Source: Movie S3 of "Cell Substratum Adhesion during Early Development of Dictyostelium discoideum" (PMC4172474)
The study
The authors measure how strongly Dictyostelium amoebae stick to glass, in wild-type and mutant cells and at different times of development. They use two assays: shear flow in a microfluidic device, and single-cell force spectroscopy, in which one cell is glued to a tipless cantilever of an atomic force microscope, pressed on untreated glass and pulled off.

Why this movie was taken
It illustrates the single-cell force assay. The three movies share one caption (top-view bright field, epifluorescence, side-view bright field); from the file order and the frames, this is the side view. It is mirror-based bright field, with no fluorescent marker shown. One panel: the cell hangs below the cantilever, and the light-coloured surface at the bottom is the glass slide. The cantilever is moved towards the glass and away again. Strain, developmental stage and frame interval are not stated for this movie, and no clock is printed. Scale bar 20 µm.

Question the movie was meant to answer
What happens to the cell's shape and to its attachment to the cantilever during an approach and retraction cycle?

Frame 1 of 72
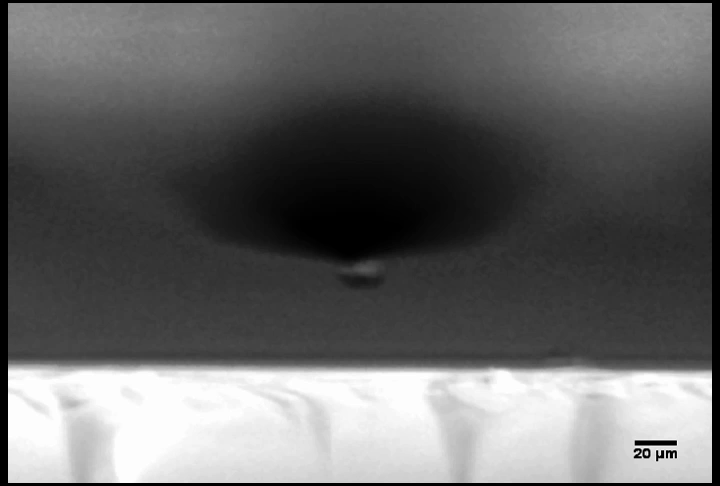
The system is a single Dictyostelium amoeba held between two possible attachments: a glued one to the cantilever above and a self-made one to the glass below. In other work, these amoebae hold to bare glass without a dedicated matrix, largely by van der Waals attraction of their surface glycoproteins (PMC3432024). The integrin-beta-like protein SibA adds a link through talin to actin, and SadA supports adhesion at least partly by controlling SibA levels (PMC12686525). The actin-myosin cortex under the membrane sets how far the cell flattens when pressed and how it stretches when pulled, so the force needed to detach it reflects both its bonds and its mechanics.

The assay will press the cell on the glass, let contact form, then pull. It measures adhesion to glass only if the glued side holds.

At present the cell is unloaded from below: it hangs from the dark cantilever as a smooth, shallow cap, with roughly 38 µm of clear medium between it and the slide. It appears broader than tall, about 20 µm by just over 10 µm, which probably means it has spread on the cantilever, although blur and the cantilever's shadow hide its upper boundary. No protrusion or strand reaches the glass, so this is the pre-contact reference shape.

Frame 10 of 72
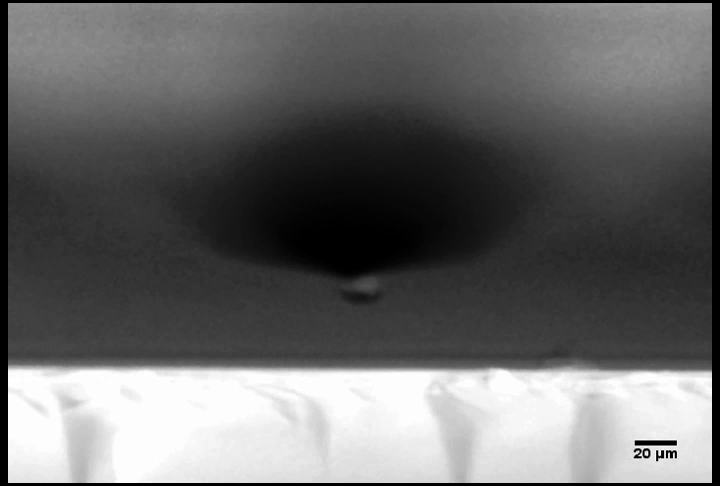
The amoeba is carried toward the glass as a passive passenger, and its glued side holds. It stays still under the cantilever at first, then both descend together by about 7 to 8 µm, leaving roughly 30 µm of medium below the cell. Because cell and cantilever keep nearly the same spacing, the cell is neither slipping nor peeling. This is only a weak test of the glue: at the few micrometres per second used with this assay in later work (PMC7377449), fluid drag is probably tiny compared with the force needed to detach a cell.

The free underside remains a smooth cap with no pseudopod or filopod visibly reaching down, so nothing here suggests that the cell senses or pulls toward the glass; molecular attraction to glass would act only over far shorter distances. The cap looks slightly narrower by the end, perhaps 2 µm. Cortical actin and myosin could be rounding up the free surface, but turning of the cell or a focus change as it descends could do the same, so I would not call this a shape response yet.

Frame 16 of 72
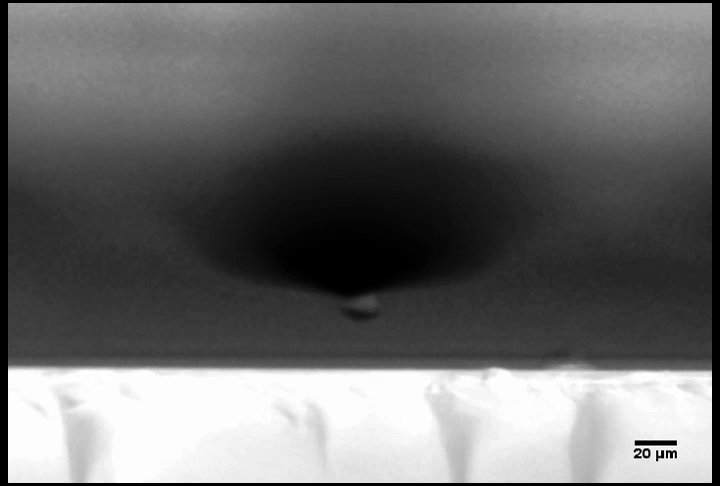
The amoeba is still only a passenger, and no contact with glass has formed. It descends about 9 µm with the cantilever, leaving roughly 22 µm of medium beneath it. Its unchanged position under the cantilever shows that the glued side goes on holding, though still without any pull from the glass to test it.

The cell again looks 1 to 2 µm narrower, and the cap does not become taller; if anything it hangs about 1 µm less deep. A cortex rounding up a cell of fixed volume should make it taller as it narrows, so a focus change or slight turn is now the likelier cause, although the hidden upper boundary prevents a volume check. The smooth underside sends no visible pseudopod toward the glass, so its adhesion molecules are probably not yet engaged there.

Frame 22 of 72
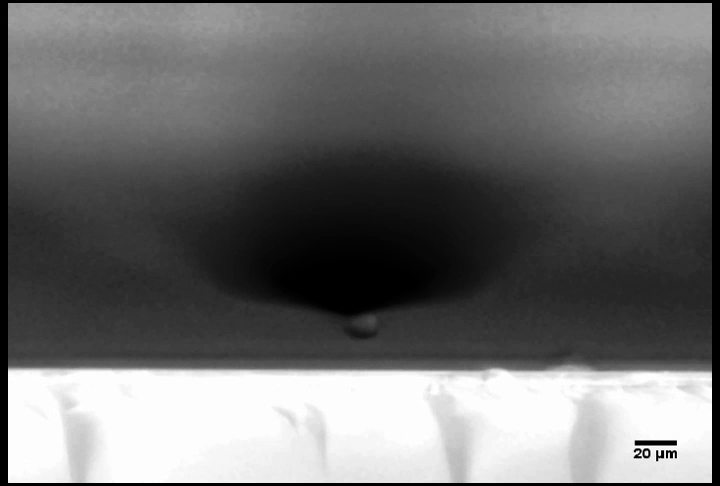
The amoeba is still carried passively with its underside free. It descends about 9 µm with the cantilever at a steady pace, leaving roughly 14 to 15 µm of medium below it. It keeps its place at the cantilever's lowest edge, so the glued attachment persists, although only a pull against glass will load it seriously.

The free part of the cell looks slightly narrower again, now near 16 µm, and it also hangs about 1 µm less deep. Slow cortical rounding predicts a cell that deepens as it narrows, because its volume is fixed, so shrinkage in both directions speaks against it. Sharper focus as the cell descends would trim the blurred rim on every side and explains this best; turning of an unevenly shaped cell could add to it. No compression from the glass can be involved yet.

No pseudopod reaches down; filopodia, which are very thin, could go unseen in this blurred side view. The cell has yet to begin its adhesion test.

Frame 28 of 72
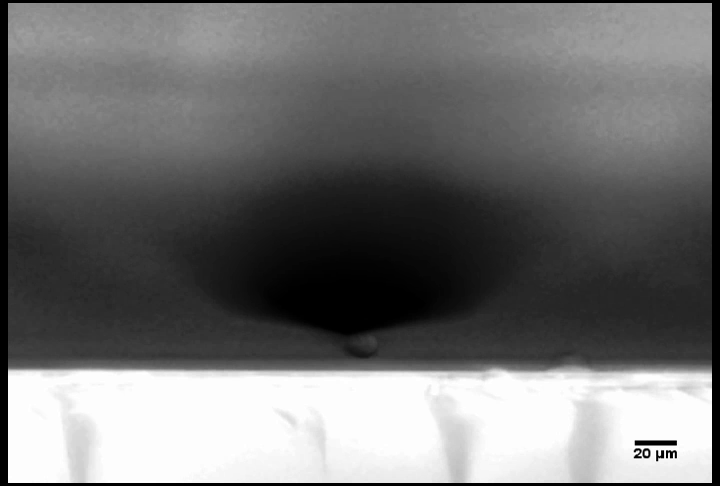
The amoeba is about to meet the glass but has not begun to deform against it. It descends another 9 µm or so with the cantilever at an even pace, keeping its place at the lowest edge, so the glued side still holds. About 6 µm of medium seems to remain below the cell. A dark band along the slide makes the true surface uncertain, so contact could come sooner than that gap suggests.

The underside stays convex, so neither glass nor the fluid being squeezed from the narrowing gap is visibly flattening the cell. Surface adhesion proteins and cell-coat attraction work over nanometres to tens of nanometres, so they are probably still idle there.

The cell stays near 16 µm wide and almost as deep as before. The narrowing has therefore stopped while the rim looks crisp, as expected if the cell has simply come into better focus; no active rounding is needed.

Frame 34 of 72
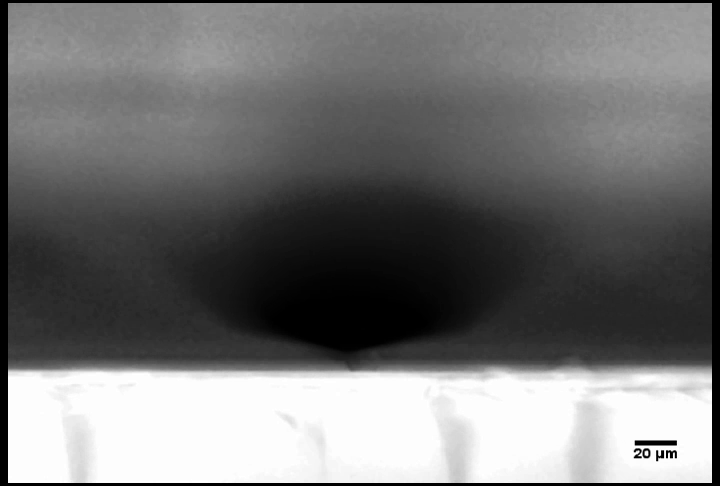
The amoeba has met the glass and is now squeezed between its two surfaces. It is lowered about 8 µm in all. Partway down it is still a rounded cap, roughly 11 µm deep, holding its shape about 1 µm above the slide. At the end only about 9 µm separates cantilever and glass, and the cell has lost roughly 2 to 2.5 µm of depth, over a fifth of what hung free.

The convex underside has become a flat base about 14 µm across, almost as wide as the cell, with one flank running straight down to the surface. The base is faint against the bright slide, so I trust its flatness more than its exact width. The cell looks no broader than before; its displaced contents have filled out the once-rounded lower corners, turning a cap into a short drum. The cantilever's last advance exceeds the remaining gap by about the depth the cell loses, so this is probably passive yielding of cortex and cytoplasm rather than active spreading.

Coat attraction and adhesion proteins such as SibA can now probably engage the glass. Compression says little about bond strength on either side; only retraction will.

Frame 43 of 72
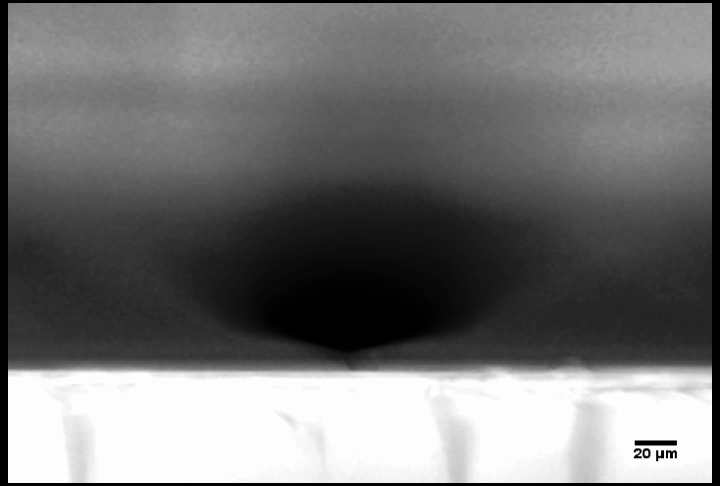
The amoeba is now held in a static dwell on the glass, with no visible change in shape. The cantilever stays about 9 µm above the slide, the cell's straight flank keeps its place beneath it, and its flat base stays about 14 µm wide. The cell neither recoils, slips sideways, nor visibly spreads beyond the compressed shape it took when lowered. This supports passive squeezing over active spreading, although poor contrast at the slide would hide a thin lamella or growth of the base by a micrometre or so.

A fixed height does not mean a quiet cell. Its cortex and cytoplasm are probably relaxing under load as actin crosslinks turn over, which would lower the pushing force without changing the outline. Meanwhile, coat attraction and adhesion proteins such as SibA have time to add bonds at the glass; in single-cell force experiments on tumour cells, longer contact raised the detachment force (PMC6147572). None of this can be seen here, and the glued side is still not tested in tension.

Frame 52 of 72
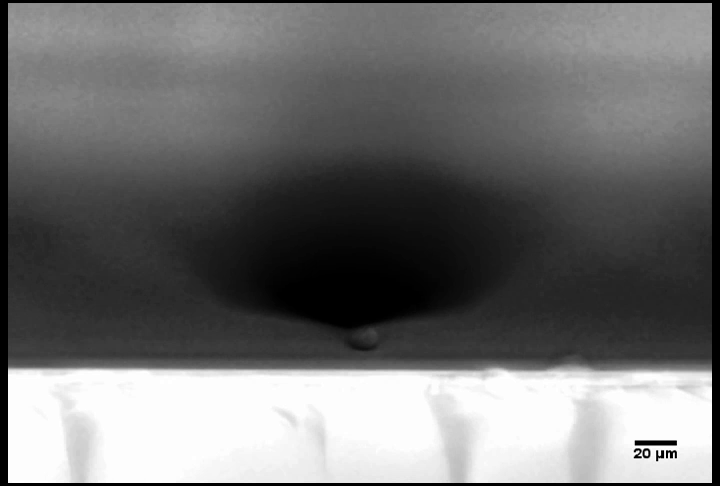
The amoeba has come off the glass and stayed on the cantilever, so whatever bonds it made to the slide gave way while the glued side held. The cantilever lifts about 11 µm in all. During the first micrometre of lift, the cell lengthens by about as much: its flanks round outward and its lower corners begin to curl up, but a broad flat base, about 12 µm wide, still sits on the glass. At this point it is still shorter than before contact, so it is being released from compression, not yet stretched. When next seen it is already about 4 µm clear of the slide, and by the end about 9 µm.

The free cell is about 10 µm deep and 16 µm wide, close to its pre-contact size. Its underside is flatter than it was at a similar height on the way down, by about half a micrometre. Fast but not quite complete recovery suggests a mainly elastic actin-myosin cortex with a slower, viscous part; active contraction could add to this.

No neck or stretched body appears, but the pull-off itself falls between two images almost 5 µm of travel apart. A brief stretch or thin membrane tether would be missed. The curling corners fit bonds peeling inward from the rim, yet unloading alone would look the same, and the detachment force cannot be read from shape.

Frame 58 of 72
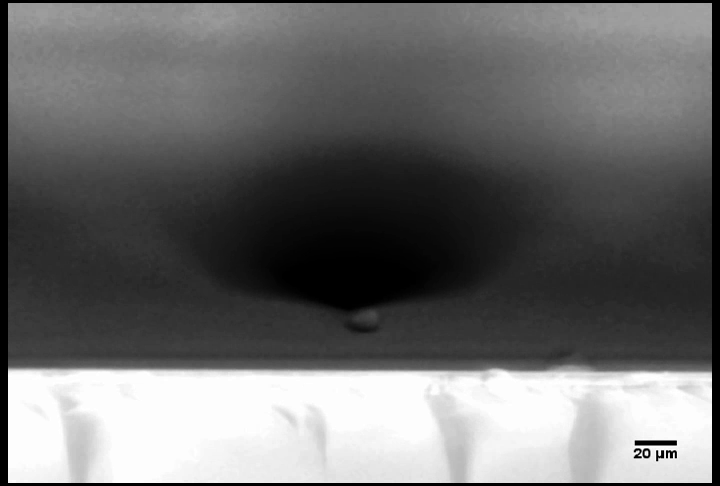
The amoeba is again a passenger, hanging from the cantilever with no visible link to the glass. It rises about 8 to 9 µm with the cantilever at a fairly even pace, so roughly 17 to 18 µm of medium now lies beneath it. The glued side neither slips nor peels, but with no link to glass it carries little load, so the real test of the glue was the pull-off itself.

The cell does not stretch downward as the gap doubles, and no strand spans it. A thick tether is therefore unlikely, although a membrane nanotube would be too thin to see here.

The cell remains about 16 µm wide and 10 µm deep, so most of its shape recovery had finished soon after it separated, as expected if the cortex springs back. Its underside is still a little flatter, and the cell about half to one micrometre shallower, than at the same height on the way down. Because the height is matched, a simple focus difference explains this poorly; it probably reflects cortex and cytoplasm that are still relaxing, although a slight turn of the cell could mimic it at this resolution.

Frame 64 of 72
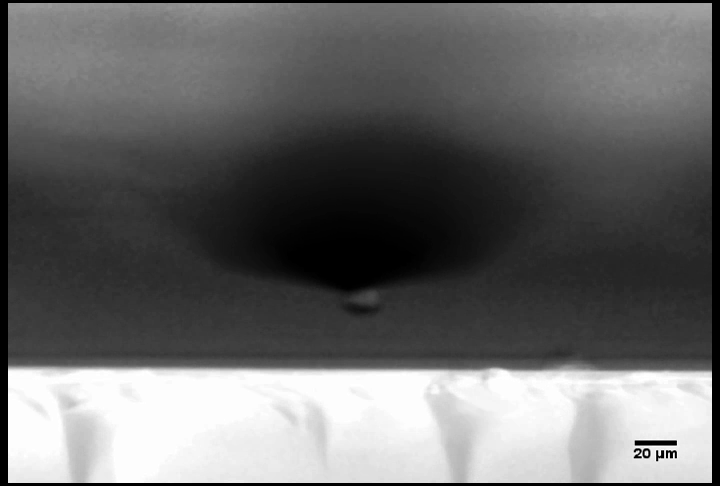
The amoeba is still being carried free of the glass, and no active shape response is needed to explain what it does. It rises about 9 µm with the cantilever at an even pace, leaving about 25 µm of medium below. Its place under the cantilever is unchanged, so the glued side survived the pull-off without delayed peeling.

The cell now looks about 18 µm wide, 1 to 2 µm broader than before, and also hangs about 1.5 µm deeper, with a softer outline. Respreading on the cantilever should make it shallower as it broadens, so growth in both directions points to focus, as did the matching shrinkage at similar heights on the way down. Slow respreading could be hidden beneath this but is not needed.

Compared at the same height with the descent, the cell is now within about half a micrometre of its earlier depth, so the small flattening left by contact is fading, although blur makes this hard to measure. No strand or pseudopod reaches the slide.

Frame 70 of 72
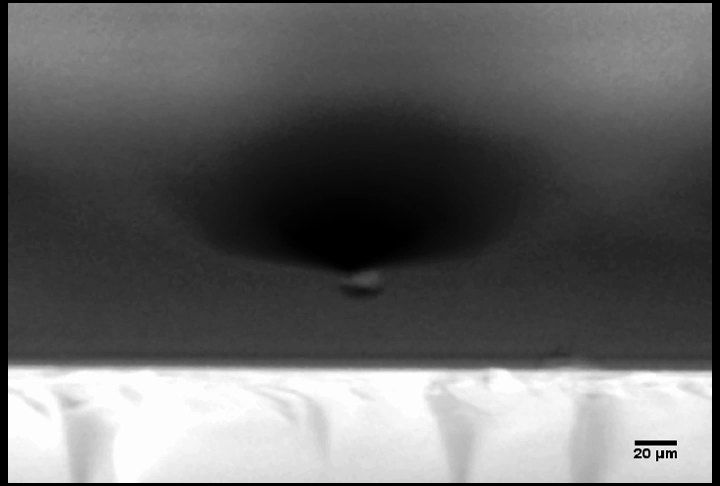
The amoeba ends the cycle much as it began: glued to the cantilever, free of the glass, and showing no lasting deformation that I can measure. It rises about 9 µm more with the cantilever, leaving roughly 33 µm of medium below, about 5 µm short of the starting gap, and the glued side shows no late peeling or slip.

The cell now appears about 20 µm wide and again about 1.5 µm deeper. Both dimensions are back to what they were at this height during the descent, so the enlargement is probably optical, mainly from focus. Slow respreading on the cantilever would have to match that reversal by chance and would not deepen the cell.

No pseudopod or strand trails below. The slight flattening seen just after pull-off is gone or lost in the blur, so the cortex has probably recovered its shape within the retraction; actin could still have remodelled without altering the outline. The glued attachment outlasted whatever bonds formed at the glass in this one cycle, the condition the assay needs; the movie does not reveal how much force those bonds bore.

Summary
A glued attachment holds one amoeba to the cantilever while the cell is pressed on glass and lifted off again. The interval is unknown, so times are frame numbers; the file shows each image three times, and successive images are about 4.5 µm of travel apart. From frames 1 to 28 the cell is carried down passively as a smooth cap, with no visible protrusion toward the slide. By frame 34 it is squeezed: it loses 2 to 2.5 µm of its roughly 11 µm depth, and its convex underside becomes a flat base about 14 µm wide. It stays so, without visible spreading, until the cantilever lifts after frame 43, while coat attraction and adhesion proteins such as SibA could add bonds. At frame 46 it has lengthened by about a micrometre with its base still on the glass; by frame 49 it is already about 4 µm clear. It then rides upward, ending at frame 70 about 33 µm above the slide. The squeezing and fast recovery fit a passive, mainly elastic actin-myosin cortex; active contraction could contribute.

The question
The movie answers this largely. The attachment to the cantilever survives the cycle: the cell keeps its place under the cantilever in frames 1, 22, 58 and 70, including after pull-off, although small slippage in the cantilever's shadow could be missed. Whatever bonds formed at the glass therefore failed first, but no image shows the cell under tension, so their presence and strength are inferred from the assay. The cell's shape goes from cap to flat-based drum and back. Just after release it is up to about 1 µm shallower and flatter below than at the same heights on the way down (compare frames 22 and 55, or 19 and 58); this fades to nothing measurable by frame 70. No neck or tether is seen, but pull-off falls between two images, so a brief stretch is not excluded.

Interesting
1. The cell separates without visible elongation. In a later study with this assay, developed AX2 cells on glass had a median peak force of about 1.6 nN and work of adhesion of about 1.7 fJ (PMC7377449). Their ratio suggests a pulling distance of only about a micrometre, which would slip between two images here. I hold this with moderate confidence. Faster imaging with a membrane dye, synchronised with force curves, would test it and show whether bonds peel from the rim.

2. The cell keeps a slightly flattened underside after release, which may be slow viscoelastic relaxation of the cortex and cytoplasm. My confidence is low to moderate: the effect is near the resolution limit and rests on one cycle, and a small turn could mimic it. Repeated cycles with different dwell times, with and without latrunculin or blebbistatin, would test it.

3. The cell sends out no visible pseudopod, but that does not make it inactive. In the companion epifluorescence movie, the cell's outline during contact changes from angular to rounder and its bright rim spots shift, which a side view would miss. Imaging a known actin reporter from below during longer dwells would show whether contact triggers remodelling.

4. The cell looks about 20 µm wide when high and 16 µm when low, and its depth rises and falls with its width by about 3 µm, both before and after contact. A cell of fixed volume should not grow in both directions, so this is probably optical; I am fairly confident. A glued rigid bead of similar size would test it.

